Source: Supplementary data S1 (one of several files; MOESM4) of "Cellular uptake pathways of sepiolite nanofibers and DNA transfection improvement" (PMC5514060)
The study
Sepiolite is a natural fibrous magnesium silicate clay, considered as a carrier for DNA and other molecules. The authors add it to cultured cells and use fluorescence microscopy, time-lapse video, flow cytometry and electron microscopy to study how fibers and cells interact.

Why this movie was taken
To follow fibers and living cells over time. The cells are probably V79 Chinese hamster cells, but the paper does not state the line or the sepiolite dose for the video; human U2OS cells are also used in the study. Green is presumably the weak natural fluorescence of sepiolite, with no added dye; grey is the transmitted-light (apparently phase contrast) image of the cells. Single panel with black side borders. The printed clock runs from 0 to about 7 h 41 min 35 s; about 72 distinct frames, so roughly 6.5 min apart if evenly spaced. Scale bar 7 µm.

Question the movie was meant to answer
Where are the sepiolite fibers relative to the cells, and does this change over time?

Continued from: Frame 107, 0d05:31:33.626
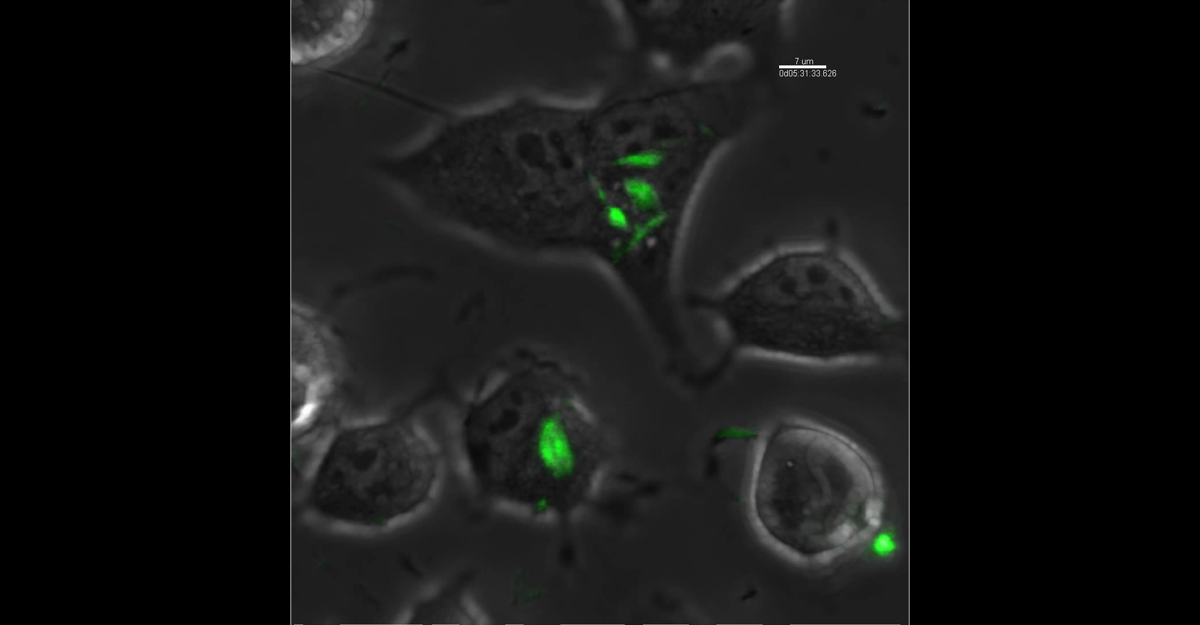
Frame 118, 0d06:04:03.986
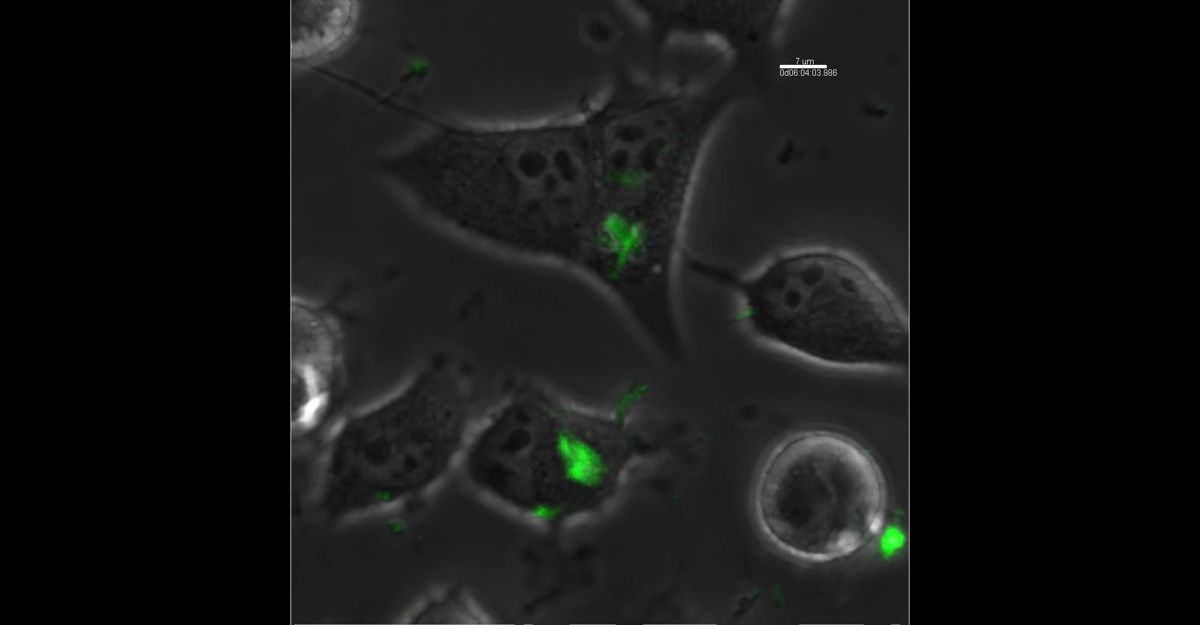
The daughter cell appears to catch a free sepiolite fiber and haul it in. The fiber starts beside the rounded, vesicle-rich cell. A thin, ruffling protrusion from the daughter reaches it by about 5 h 44 min; by 5 h 51 min clay lies well back along that protrusion, and by 6 h 04 min a fiber projects from the daughter's margin. The fastest step, roughly 10 µm in 6.5 min, fits retrograde actin flow combined with protrusion retraction. This looks like the capture step before possible uptake, but the fiber is still at the edge and the main bundle stays put.

The central cell's separate bundles keep their arrangement until 5 h 51 min, then close into one cluster behind the nucleus. Transport and merging of clay-filled compartments is possible, though tilt and focus also dim some pieces. Its lower bridge to the right-hand cell parts by 5 h 44 min, leaving one thin tether.

The vesicle-rich cell becomes nearly spherical, so mitosis and injury both remain open; its aggregate stays outside.

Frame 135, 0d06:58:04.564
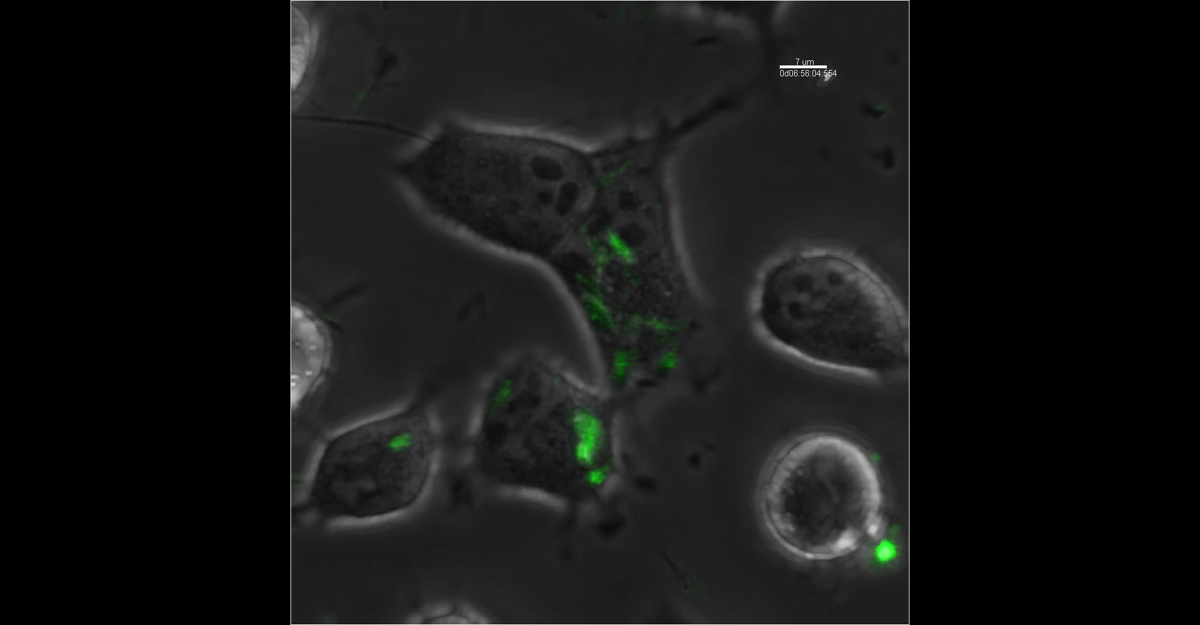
The central cell migrates toward the daughter, and its clay spreads out inside its outline. Its nucleus advances roughly 10 µm while the upper neighbour's barely moves, leaving a thin rear tail as the lower extension broadens against the daughter. Until 6 h 30 min it holds one compact bundle and one thin bar; the compact bundle then loosens, and by 6 h 56 min separate bundles run from the nucleus to the front. Cortical flow or diverging vesicle traffic could tease them apart, so the earlier cluster was not a lasting merger.

The foremost pieces may instead be newly caught. The fiber I thought the daughter was hauling in stays at its edge until 6 h 23 min; by 6 h 30 min it lies against the central cell's ruffling tip, which carries clay from 6 h 43 min, so hand-over is plausible.

The daughter gathers its lower marginal aggregate beside the main bundle. Another aggregate appears on its upper margin and lies slightly inside by 6 h 56 min, consistent with capture and early uptake. Its sister becomes compact and shows a persistent particle, faint at 6 h 17 min and clear from 6 h 30 min. The round cell has neither divided nor blebbed.

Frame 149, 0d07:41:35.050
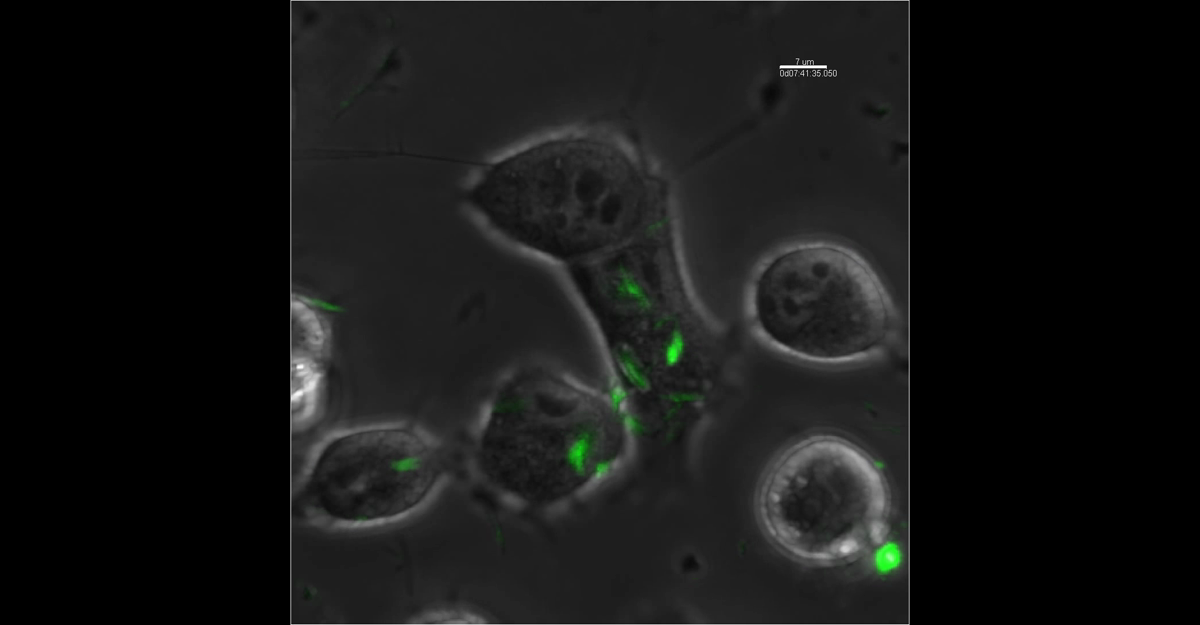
The central cell keeps its clay in the cytoplasm ahead of its nucleus while sorting it into clearer pieces. A compact bundle brightens from about 7 h 15 min and a lens-shaped one turns nearby, probably through vesicle traffic or cortical flow, though fibers tilting into focus would also brighten. Its foremost pieces move onto the contact with the daughter by 7 h 41 min, so transfer is possible but not shown. The upper neighbour retracts its rear by roughly 10 µm and presses against it, still with no obvious clay.

The daughter rounds slightly but keeps its nucleolus. Its main bundle ends deeper as the cell margin advances past it, which fits internalisation, although rearward surface flow could look the same. The visible bundle also falls to about half its earlier area by 7 h 22 min, probably because rounding tilts part of it out of focus. Its upper aggregate returns to the margin by 7 h 02 min, then dims and lies slightly inside again from 7 h 15 min, so uptake there stays undecided. The sister keeps its own particle.

A fiber newly contacts the rounded cell to the far left, so capture continues. The phase-bright round cell stays undivided, its aggregate still outside. Over nearly eight hours, clay is held and rearranged by living cells, but entry remains unproven without optical sections.

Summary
These adherent cells keep remodelling their actin cortex, adhesions and membrane, and sepiolite that touches them becomes firmly held and is moved along with them. Clay is already on or in several cells at 0 h. A cell bearing one large bundle rounds from about 10 min and divides near 1 h 31 min; one daughter receives the whole visible bundle, returns to interphase by 2 h 23 min and still holds clay at 7 h 41 min. Its sister starts with no visible clay and acquires some between 3 h 15 and 3 h 28 min, after clay reaches its contact with another cell. The central cell holds a faint bundle beside its nucleus from 0 h, gains a compact particle by 1 h 31 min after clay met its ruffling margin, and shows several separate bundles by about 4 h 46 min. These travel with it, cluster by 6 h 04 min and spread ahead of its nucleus by 6 h 56 min. Dynein-driven traffic of clay-filled compartments or cortical flow could do this. Aggregates at cell margins behave differently: some ride along the surface, some are lost, and the one beside the round cell stays outside. Most remaining cells become compact after about 5 h.

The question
The movie answers partly. Sepiolite lies free on the substrate, at cell margins and within cell outlines, and its position changes over time. Persistent association is clear: the daughter's bundle survives division and respreading (0 h, 1 h 44 min, 3 h 47 min), and the central cell's bundles move with it (5 h 31 min, 7 h 41 min). An aggregate beside the round cell remains extracellular (5 h 31 min, 7 h 41 min). Internalisation is probable for the daughter's main bundle and plausible for the central cell and the sister, but clay on top of a cell would look similar in this single view. Brightness does not report load: the daughter's bundle changes several-fold in visible area and recovers, so focus and tilt matter. Nuclear entry and exit from cells are not shown, because overlap and focus explain those appearances equally well.

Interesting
First, division left the bulky bundle in one daughter, yet the sister later caught clay of its own. Clay load may therefore become unequal across a lineage, with later capture partly offsetting dilution. The one-sided inheritance is clear, but it is a single event. Tracking many divisions with confocal stacks would test it.

Second, broad, flat cells became compact over hours, including the right-hand cell, which has little visible clay late on. Weakening adhesion from light exposure, culture conditions or sepiolite could cause this. The change is clear; the cause is unknown. Untreated cells imaged identically, unilluminated treated cells and paxillin labelling would separate these.

Third, clay seems to be gathered at ruffling margins (1 h 18 to 1 h 31 min) and may pass between touching cells or be hauled in along protrusions, between 3 h 15 and 3 h 34 min and between 5 h 44 and 6 h 30 min. Confidence is low for transfer, because aggregates dim between frames and cannot be told apart. Faster volumetric imaging with differently labelled cells and a membrane dye would test transfer; actin or dynein inhibitors would test what moves the clay.

